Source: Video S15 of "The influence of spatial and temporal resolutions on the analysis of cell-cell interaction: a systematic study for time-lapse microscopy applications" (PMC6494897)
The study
The authors use simulated videos and real organ-on-chip videos to test how pixel size and frame rate affect cell tracking and measures of immune cell movement and contact with cancer cells.

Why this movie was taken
It is one of seven regions of interest (Videos S12-S18) from the comparative (treated) experiment; Videos S6-S11 are the control. The text given does not name the treatment. Human HER2+ breast cancer cells (BT474) and peripheral blood mononuclear cells from healthy donors were mixed 1:10 in a 3D collagen I gel in a microfluidic chamber. The cells are unlabelled; this is greyscale transmitted light, one panel. Each crop is centred on one target cancer cell. Images were taken every 20 s for 3 h at 0.454 µm per pixel, so the field is about 137 µm wide. The file has 541 frames, matching that schedule. No clock or scale bar is visible in the frames shown.

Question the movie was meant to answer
How do immune cells move around the central target cell, and do they come near it, and for how long?

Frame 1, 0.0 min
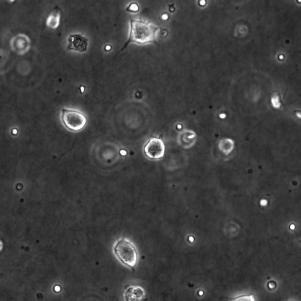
The system is a small piece of tumour–immune tissue rebuilt on a chip: HER2+ BT474 breast cancer cells and healthy-donor blood mononuclear cells (mainly lymphocytes, plus monocytes and some NK cells) embedded in collagen I. In such gels, immune cells generally crawl by rapid actomyosin-driven shape change, squeezing between fibres. Killing by cytotoxic T or NK cells normally requires direct contact, so how close they come and how long they stay matters. This movie follows that around one target cell; the treatment is not named.

The central target is compact and nearly round, with a sharp bright rim and a textured interior, which suggests an intact cell that has not spread into the matrix. A larger neighbour is angular with a thin process, so it is probably anchored to collagen, while a dark, granular, shrunken body nearby may be a dead cell. The small, bright, round bodies are the likely immune cells, though at the stated scale they measure only about 3 µm, small for lymphocytes, so some may be debris or the scale may be off. The nearest two lie several micrometres from the target, without visible contact. Blurred, ringed cells sit at other depths, so overlap with them would not prove touching. One frame cannot show which cells are motile.

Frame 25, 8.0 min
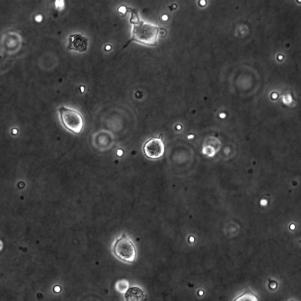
The immune cells are now patrolling the gel, but none makes a clear contact with the target. Just beside the target, a rounded, ringed cell crawled about 11 µm away in 8 min, leaving behind a bright rod that stayed put and so did not belong to it. A second cell moved about 8 µm toward the first until the two overlapped, though their differing focus means they may only be passing at different depths. Speeds of 1–2 µm/min with little polarised shape fit slow searching, probably actomyosin-driven.

This corrects my first reading: these 7–9 µm cells are better lymphocyte candidates, while many of the 3 µm bright bodies never move and are probably debris. One small body did enter near the dark granular cell, so they are not all inert.

Toward the lower edge, a round cell slid off a granular cell and stayed beside it. The angular cell gained a folded body at one corner, either its own protrusion or a visitor. The target remains round and sharp-rimmed, with no sign of injury.

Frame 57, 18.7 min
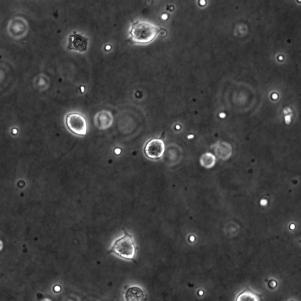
The immune cells keep searching slowly, with one lingering encounter away from the target. Beside it, a bright cell moves across its paler partner, emerges above it, squeezes into an elongated shape, crosses back and rounds up on the opposite side. Staying with one partner for ten minutes argues against my earlier idea of a simple pass at different depths; probably they adhere or share a matrix gap. By contrast, the lower round cell leaves its granular neighbour and reaches the field's edge, so that encounter was brief.

A defocused cell drifts about 4 µm closer to the target, its rings tightening as if it were nearing the focal plane. Their outlines overlap, but contact is unproven, and the target remains intact.

The angular cell's corner fold repeatedly extends and flattens, favouring its own protrusion over a visitor. At about 14–15 min the fold stretches up to a small bright body, which then crawls away and leaves past the field's upper edge by about 18 min while the fold swings back, so it was touched but not taken up. The angular cell also withdraws its thin process, while the spindle-shaped cell quickly loses its tapered tip, probably through actomyosin contraction and loosened adhesion. The teardrop cell below instead sprouts new corners.

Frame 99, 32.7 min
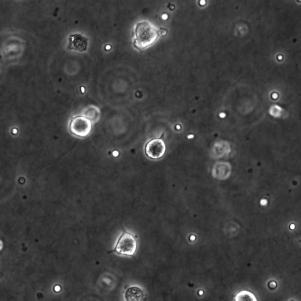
The immune cells keep searching, and one has now settled at a neighbouring cell rather than at the target. It crawls to the former spindle-shaped cell within about 2 min and stays against its upper edge for roughly 10 min, their outlines overlapping by the end. Over the same period that cell rounds up fully. Because it began losing its tip before the visitor arrived, contact is not clearly the cause; detachment or mitotic rounding could also explain it, and no blebbing or lysis appears.

Beside the target, the bright cell leaves its paler partner, loops about 18 µm away and returns below it at about 2 µm/min. This weakens my idea of stable adhesion; it may be retracing a loose path in the collagen. The defocused cell skirts above the target and blurs further, so a real touch is unlikely. Another searcher, near the right edge, alternately elongates and rounds, then reverses direction.

The target remains round and intact, while the angular cell keeps remodelling its edge.

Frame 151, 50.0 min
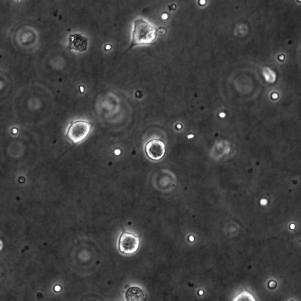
The immune cells keep searching, and their visits end without killing. The visitor leaves the former spindle-shaped cell within about 3 min and reaches a defocused cell nearby. Its host then becomes oval and regrows corners and a pointed end, so its rounding was reversible; this corrects my mitotic suggestion and argues against a lethal hit. Probably contractility relaxed and it re-adhered to collagen.

The bright searcher crosses its paler, stationary partner once more and travels about 30 µm at 2 µm/min, arriving below the target. Its rings spread as it goes, so it is probably leaving the target's depth, and a gap remains. The defocused cell already above the target swings out to its right flank by about 41 min, then returns over its upper side and overlaps it from about 45 min, so it is patrolling back and forth here, but contact is still unproven. The target shows no injury.

Elsewhere, a bright body crosses the outline of the lower granular cell from one side to the other in roughly 8 min and slips out past the field's edge, leaving its host's granular texture as before. The angular cell regrows a thin process while the teardrop cell retracts its corners, so shape change here goes both ways.

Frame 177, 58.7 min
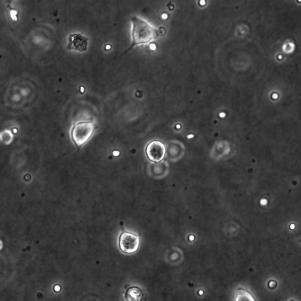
The target now attracts its closest company so far, with two immune cells lingering at its border. The upper one arcs around it to its right flank. The searcher below closes its gap until their outlines overlap, its rings tightening, so it is probably returning toward the target's depth, which reverses the drift I inferred. Both stay less sharply focused than the target, so touching remains unproven. The target keeps its intact rim, which argues only against rapid killing.

The earlier visitor leaves its defocused partner and returns to the former spindle-shaped cell's upper edge. The host narrows to a point opposite, perhaps by retraction; repeat visits suggest local confinement or attraction.

Another immune cell travels roughly 40 µm, at about 5 µm/min, passing the two lower cells without stopping. The population therefore mixes fast transit with local searching.

The angular cell's body dims as its corners stretch, probably by spreading thinner. A bright body runs along its lower edge and ends as a distinct sphere, either a bleb or a small visitor.

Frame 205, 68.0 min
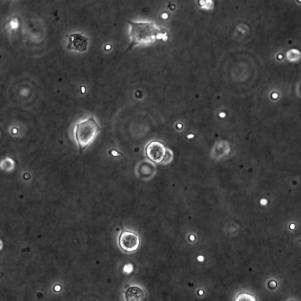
One immune cell has now probably made real contact with the target. Two visitors cross and overlap below its right side, so their identities may have swapped. They then separate, one slipping toward the lower left while the other sharpens into the target's focal plane and presses against its right flank. Similar focus makes touching much likelier than before, though the target's intact rim shows no killing response yet.

Near the lower cells, the fast traveller turns toward the upper one, veers off before reaching it and moves about 35 µm in all at roughly 4 µm/min. Its rings shrink until, from about 63 min, it is a compact bright body, then it passes over a stationary body of similar size and leaves it behind. One and the same immune cell can therefore look like a wide ringed cell or a small bright body, probably because it changes depth. I therefore relied too much on size: only persistent immobility suggests debris. A similar body leaves the lower granular cell, whose outline survives.

At the angular cell, the bright sphere pulls slightly away, then travels around the edge and elongates, favouring a visitor over a short-lived bleb. The former spindle-shaped cell regains several corners, consistent with renewed adhesion.

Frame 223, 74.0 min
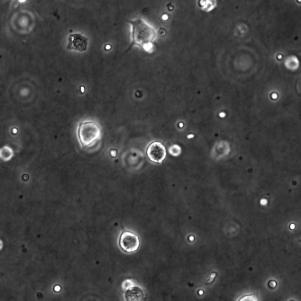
The probable contact with the target has ended without visible harm. Its immune visitor slides from the lower right flank to the upper right, stays pressed to the border for about 5 min, then rounds up and detaches in the last minute, leaving a narrow gap. The target's rim and interior stay intact, consistent with brief scanning without a stable synapse, although delayed death remains possible. On the opposite side, two defocused cells converge until their identities are lost; one ringed cell emerges and moves off.

At the former spindle-shaped cell, the visitor apparently crosses from the upper edge around the right side to the lower edge, while the host loses its pointed end, reversing some of its re-adhesion.

The angular cell's bright companion rounds up and crawls about 8 µm to its lower edge, strengthening the visitor reading, as the host withdraws its right corner. The body that left the lower granular cell returns to overlap it. The compact searcher nearby travels about 10 µm and elongates, confirming that it is motile.

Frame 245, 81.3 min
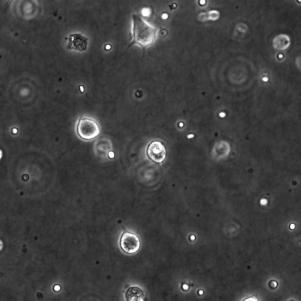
The immune visitor has re-engaged the target and moved into its outline. After detaching, it slips around the lower right, elongates, then compacts against the border at about 79 min. It overlaps the rim a minute later, and by 81 min bright folded material fills the target's interior. The rim stays continuous, so the visitor has probably squeezed over or under the target; entry into it (a cell-in-cell event) is possible but unproven. Sudden internal injury is less likely, because the visitor vanishes from outside as the brightness moves inward. The "ended" contact was therefore only a pause.

At the angular cell, the companion flattens along the right flank, rounds up and leaves above the top corner, confirming a crawling visitor. The former spindle-shaped cell's visitor also detaches downward, and its host rounds again.

One small body, still for most of the interval, jumps about 8 µm in the last minute or so, either by starting to crawl or by being pushed, so temporary immobility does not prove debris.

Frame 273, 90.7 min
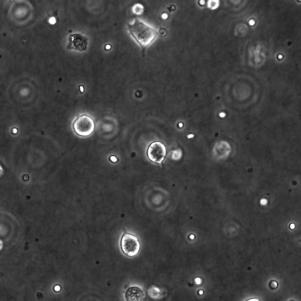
The immune visitor has passed over or under the target and come out on the other side, which argues against entry into it. Its brightness shifts to the target's upper right, crosses the border at about 84 min and lies outside by 86 min, while the target's interior returns to its earlier granular texture. The visitor then narrows into two lobes, probably squeezing its nucleus through a tight collagen pore, and rounds up a small gap away. The target gains a tiny point on its lower edge, possibly a retraction fibre, but shows no blebbing or lysis. A defocused neighbour nears this tip, then retreats about 12 µm.

Departures elsewhere were also temporary: the angular cell's companion folds over its upper corner and lifts off again, and the former spindle cell's visitor circles its right side, though at another depth, as that host becomes fully round.

A small bright body, probably the earlier jumper, travels about 26 µm at 8–10 µm/min and then stops. This favours crawling over a push, with lymphocyte-like bursts and pauses.

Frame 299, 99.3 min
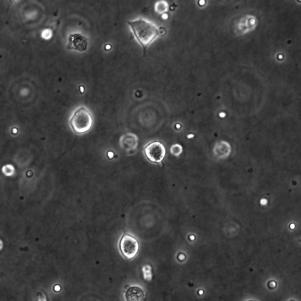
A second immune cell is now closing on the target, leaving it flanked but unharmed. The former spindle-shaped cell's visitor departs and crawls about 12 µm toward the target's opposite flank, its rings tightening as it nears the focal plane, then slows a few micrometres short. On the right, the earlier visitor dips along the flank and returns, staying at or within a narrow gap of the border. The target's left side draws into a blunt corner late in this approach, probably local protrusion or matrix adhesion; the arriving cell need not have caused it. There is no blebbing or lysis.

The former host regains a pointed top after its visitor leaves, so rounding is again reversible.

Below, a small bright body sits still until about 95 min, then travels about 13 µm in 4 min, again showing pause-and-burst crawling. The lower granular cell's companion departs and stretches into two lobes, probably squeezing through matrix. The angular cell's companion briefly folds over its upper edge, then moves away.

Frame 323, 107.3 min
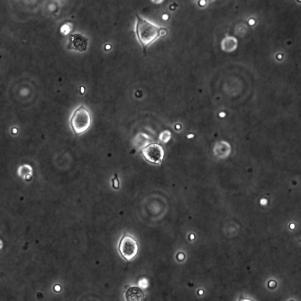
The target now has immune cells at both upper borders, its most crowded moment so far, but shows no response to attack. The left-hand arrival circles to the upper left and overlaps the rim by about 105 min, while a defocused cell converges from above until the two are hard to separate. Both remain softer than the target, so contact there is only possible. The right-hand visitor stretches along the flank at about 102 min, climbs, then rounds up and ends against the upper right border; its sharper focus makes touch likelier. The target's blunt left corner sharpens and its small lower point persists, suggesting matrix anchorage, without blebbing or lysis.

The former spindle-shaped cell narrows and regains a lower point, again probably re-adhering without its visitor.

Below it, a small body pauses, then crawls about 11 µm from 102 min, becoming elongated and tapered, which supports active polarised motility. The lower granular cell's companion alternates between two-lobed and round before returning to it, and another searcher reaches the dark, probably dead cell.

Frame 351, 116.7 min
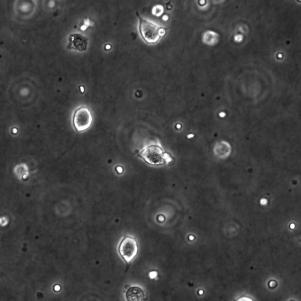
The target is now under its closest immune engagement since the earlier crossing, still without clear injury. The right-hand visitor touches the upper border at about 109 min, rounds up and backs off. By 115 min it has flattened into a blade along the right flank, then bunches into a lobed body lower down. It is probably squeezing between target and collagen, which would enlarge contact but need not mean a stable synapse. The left-hand visitor slides over the target's top and, from about 112 min, its bright folds lie within the target's outline and brighten its interior, as in the earlier crossing; it has probably begun to squeeze over or under the target. The blurred body above is probably the defocused cell that had converged on it, though the two were hard to tell apart. The target extends its left corner and looks broader and flatter, probably mainly because the visitor now overlaps it.

Below, a resting small body becomes narrow and dark-edged, crawls about 19 µm within 5 min, then rounds up again, linking shape to motility state. The dark cell's searcher crosses its upper edge and leaves pinched in two.

The angular cell loses its lower point between about 112 and 115 min, probably through detachment and contraction, as another round cell arrives above it.

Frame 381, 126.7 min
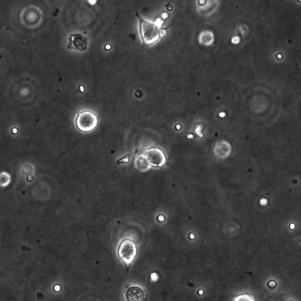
The target loses its sharpest contact, while another immune cell probably finishes a slow passage across it. By 118 min the right-hand visitor detaches, rounds up, crawls about 19 µm away and folds beside a stationary bright rod. The target's interior stays bright and folded, with a doubled border, until about 126 min; a bright margin then shifts to its lower left, a 7 µm ringed body bulges out there, and the interior returns to its dark, granular texture. The earlier left-hand visitor has therefore probably spent about 14 min squeezing over or under the target, far longer than the first crossing. A large bleb is less likely, because the interior dims as the body appears outside, although a swap with the defocused cell above cannot be excluded. The target simultaneously draws in its left corner, and its continuous rim gives no sign of lysis.

Nearby, a long-resting small body becomes triangular, then tapered, as it starts crawling after 123 min. The former spindle-shaped cell rounds again without an obvious visitor, favouring intrinsic contraction.

A defocused cell drifts to the teardrop cell, while the angular cell's visitor folds onto its upper edge. The dark cell's searcher leaves.

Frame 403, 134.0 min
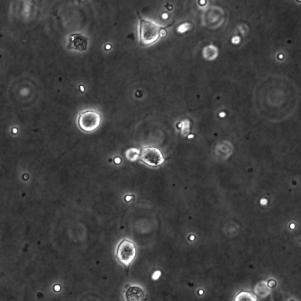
The body at the target's left flank now behaves as an immune cell in motion, which makes a bleb untenable. It stays pressed to the border until about 131 min, slides roughly 6 µm upward and outward, then sharpens and rounds up, leaving only a narrow interface with the target. Together with its passage across the target, this cell has probably been in near-continuous overlap for almost half an hour. The target regains its left corner and gains an angular right end by about 128 min, while the visitor still overlaps it. Its rim persists without lysis, though lethal damage can appear later.

The earlier right-hand visitor elongates across the stationary rod, then emerges on the target-facing side, probably threading a collagen gap. Below, a small body rests until about 128 min, then crawls some 26 µm at 4–6 µm/min, turning sharply toward the target; one turn does not prove chemotaxis. The tapered body nearby does the opposite, rounding up and stopping.

The angular cell's visitor peels off and ends about 11 µm away, while the host keeps a fine process at that corner. The small sphere by the same corner has not moved since the start, so it is probably lodged in the gel and is separate from the departing visitor.

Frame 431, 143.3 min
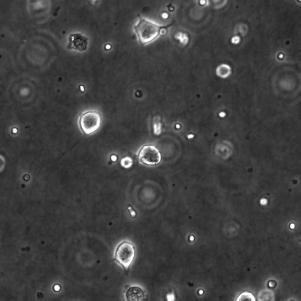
The target is losing its left-hand visitor without visible harm, while another immune cell returns toward it. The left-hand cell separates by about 137 min, crawls down and outward, and squeezes up against a small bright body near 141.7 min before both reappear as separate bodies. It ends about 3 µm from the target, which keeps its rim and granular interior and changes from a pointed oval to a squarer outline. Probably local contraction and re-adhesion drive that reshaping.

The earlier right-hand visitor leaves the rod, rounds up, arcs over and descends about 27 µm in total (near 3 µm/min), ending elongated and two-lobed about 5 µm above the target, as if threading a tight collagen gap. The defocused cell only shifts to the target's right at another depth.

Below, the small crawler lunges roughly 10 µm sideways, pauses until about 140 min, then backtracks, which weakens any hint of chemotaxis. The angular cell swaps its tall left point for a broader corner, and its former visitor lingers nearby, becoming lobed.

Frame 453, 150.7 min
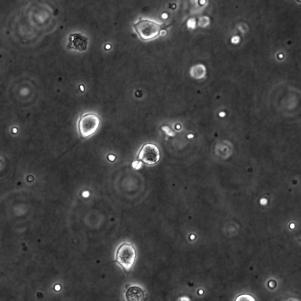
The target was touched on two sides in quick succession, so the left-hand visitor's departure was only a pause. The upper visitor lunges about 7 µm down to the target's top right border by 144.7 min, rounds up and flattens there for about 3 min, then stretches into two lobes and backs off toward the resting bright bodies, probably squeezing its nucleus through collagen. Meanwhile the left-hand visitor crawls back, reaches the border with a leading lobe at about 146 min and stays compacted against the lower left flank. Their matching focus makes contact likely, but four to five minutes is short for a stable synapse, and the target keeps its rim and granular interior, without blebbing or lysis.

Below, the small crawler bursts past at up to 9 µm/min, then rounds up and stops after about 30 µm, arguing further against chemotaxis.

The angular cell's visitor brushes the host's right corner, then settles beside another round cell, so visitors pair with immune-like neighbours too. The host flattens, losing its lower point.

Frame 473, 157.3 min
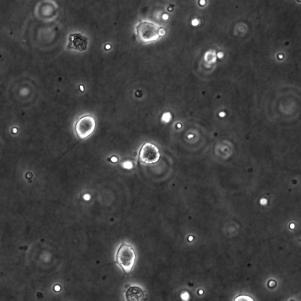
The target's lower-left visitor ends its second contact after roughly 9 min, again without visible killing. It stretches along the border near 153 min, peels away from about 155 min with a trailing lobe, and ends compact about 3 µm off, probably by pulling its rear free with actomyosin contraction. The upper visitor also retreats some 6 µm, rounds up and idles. The target keeps its rim and granular interior, so these visits still resemble scanning. A defocused cell crawls about 15 µm to the target's lower right, overlapping its outline at another depth.

The pairing near the angular cell was brief: the partner leaves and crawls about 16 µm down to a ringed cell, which a small bright body also reaches by 156.3 min after a late burst. Immune-like cells thus gather among themselves, through attraction or a shared collagen path.

The angular cell draws in its right corner until its edge lies beside the small sphere, which stays fixed in place and so seems lodged in the gel. The former spindle-shaped cell loses its lower point and rounds again without an obvious visitor, further favouring intrinsic contraction.

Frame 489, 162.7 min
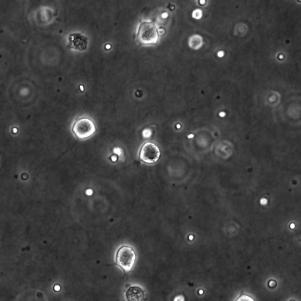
The target is being approached again from above as its lower-left visitor leaves. The upper cell idles until about 160 min, then elongates, becomes two-lobed and rounds up just over the target's top border, about 11 µm from its start. This probably reflects the nucleus being squeezed through a collagen gap, but a narrow gap still separates the cells. The lower-left visitor stretches, squeezes past the resting small body and ends some 7 µm from the target, so that contact has now clearly ended. The target loses its left corner and rounds slightly, with its rim and granular interior intact, while the defocused cell drifts off its lower right.

The cluster near the angular cell disperses, arguing against strong mutual adhesion: one defocused partner travels about 34 µm at 6 µm/min, the ringed cell crawls about 9 µm the other way, and the small body stays put.

The former spindle-shaped cell becomes fully round, again without an obvious visitor, consistent with intrinsic contraction. The angular cell squares off as its lower edge flattens.

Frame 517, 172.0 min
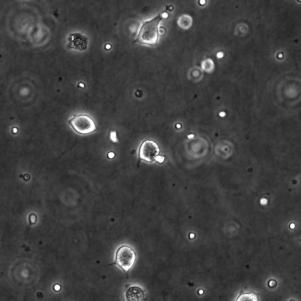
An immune cell has crossed the target again, this time from top to bottom, in only about 3 min. The upper visitor reaches the top border at about 163 min, brightens the target's interior from 164.7 min and emerges below by 167.3 min; it then slides to the lower right flank and presses in as an angular lobe. As with the earlier crossing, the quick exit and restored granular interior favour squeezing over or under rather than entry. The target regains its lower-left corner without lysis, although the visitor obscures its lower right rim. On its right, two defocused cells converge until their rings overlap, at other depths than the target.

The lower-left visitor crawls about 7 µm up and idles beside the former spindle-shaped cell, which regrows two pointed ends, so its rounding was reversible again, probably through re-adhesion.

The small crawler travels about 28 µm, peaking near 9 µm/min while tapered, then slows. A defocused searcher covers roughly 37 µm and ends beside a round cell. The angular cell extends a long tip to a stationary bright body from about 167 min, probably by protruding along collagen, as a defocused cell appears at its opposite side.

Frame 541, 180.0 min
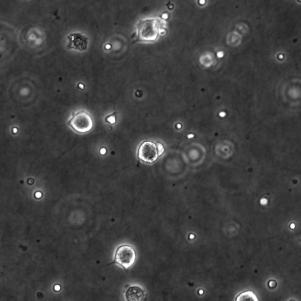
The recording ends with an immune cell still against the target, after roughly 12 min of near-continuous probable contact and no visible killing. The visitor stays at the lower right flank until about 178.7 min, then slides up and flattens into a crescent along the right border. That widens the apparent interface, but continued sliding suggests scanning rather than a fixed synapse. The target becomes rounder and loses its lower-left corner, with rim and granular interior intact; death after the 3 h remains possible.

The defocused neighbour at its right resolves into two ringed cells, probably separating after overlapping in depth.

Nearby, the former left-hand visitor sends out short points and crawls about 8 µm upward. The resting small body narrows into a rod near 176 min, shifts about 4 µm and rounds up, again coupling shape to motility. The former spindle-shaped cell rounds too.

A round cell moves onto the angular cell's right flank from 176 min. The host's long tip retracts by 178.7 min; contact could have triggered this, but intrinsic contraction is equally plausible.

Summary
The immune cells crawl through collagen by changing shape, probably using actomyosin contraction, and repeatedly scan the cancer cells they meet. Most searchers moved at 1–5 µm/min, with small bodies bursting to about 10 µm/min between pauses. For the first hour they passed near the target at other depths, without proven contact. The first probable contact came around 68 min and loosened at 74 min. The visitor then returned, crossed over or under the target at about 80–84 min, and came out on the other side.

Immune cells gathered at both upper borders by 107 min, and one flattened along the right flank around 115 min. Another probably slid over or under the target from about 112 to 126 min, emerged at the left flank and left it near 134 min. Two sides were touched at about 145–155 min. A further crossing took place at 164–167 min, and that visitor was still against the target at 180 min.

The target kept its rim, and its granular interior returned after each passage. It reshaped reversibly and shifted by no more than about 5 µm. The neighbouring cancer cells also rounded and re-extended, with no visible immune killing.

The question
The movie answers this partly. Immune cells did come near the target, increasingly after about 58 min. They arced around it, slid along its border, left and returned, and crossed it twice quickly and probably once slowly. Probable contacts lasted from about 1–3 min (near 109, 115 and 145 min) through 5–9 min (68–74, 79–86 and 146–155 min) to at least 17 min for the last (163–180 min, when recording ended). The longest was probably the left-hand visitor's near-continuous overlap, about 105–134 min, if it was one cell throughout. The 99.3 and 143.3 min frames show close approach without clear contact, and the 180.0 min frame shows the flattened visitor.

Contact itself remains unproven, because a single focal plane lets cells at other depths overlap, and identities were sometimes lost when cells merged. Survival does not prove harmless contact: in other 3D cultures and in mouse tumours, most cytotoxic T-cell contacts are short (median 15 min in tumours) and non-lethal, yet can leave sublethal damage that adds up (PMC8410835). One field cannot show any treatment effect.

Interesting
First, immune cells crossed the target's outline in 3–4 min twice, and probably once in about 14 min. Squeezing between target and collagen is most likely (moderate confidence), but brief entry into the cell is not excluded. In the control movie S6 an immune cell also lies within a cancer cell's outline and leaves at about 124 min, so this need not depend on treatment. Fast confocal stacks with differently labelled membranes would decide.

Second, the former spindle-shaped cell rounded and re-extended repeatedly, often with no visible visitor (rounding near 120 and 157–163 min, points regrown by 172 min). This suggests intrinsic cycles of contraction and re-adhesion (fairly confident that it is reversible, less so of the cause); a cancer cell in control S6 likewise withdraws and regrows processes. Myosin or ROCK inhibitors, collagen imaging and cancer cells cultured alone would test it.

Third, some bodies of about 3 µm rest, elongate, crawl and round up again, so not all are debris (confident). One of them was a wide ringed searcher before its rings shrank (57–83 min), so at least this one is probably an immune cell seen nearer focus. The round target measures only about 10 µm, small for BT474, so the scale may be underestimated and with it every speed. CD45 and nuclear labels, plus a calibration slide, would settle both points.

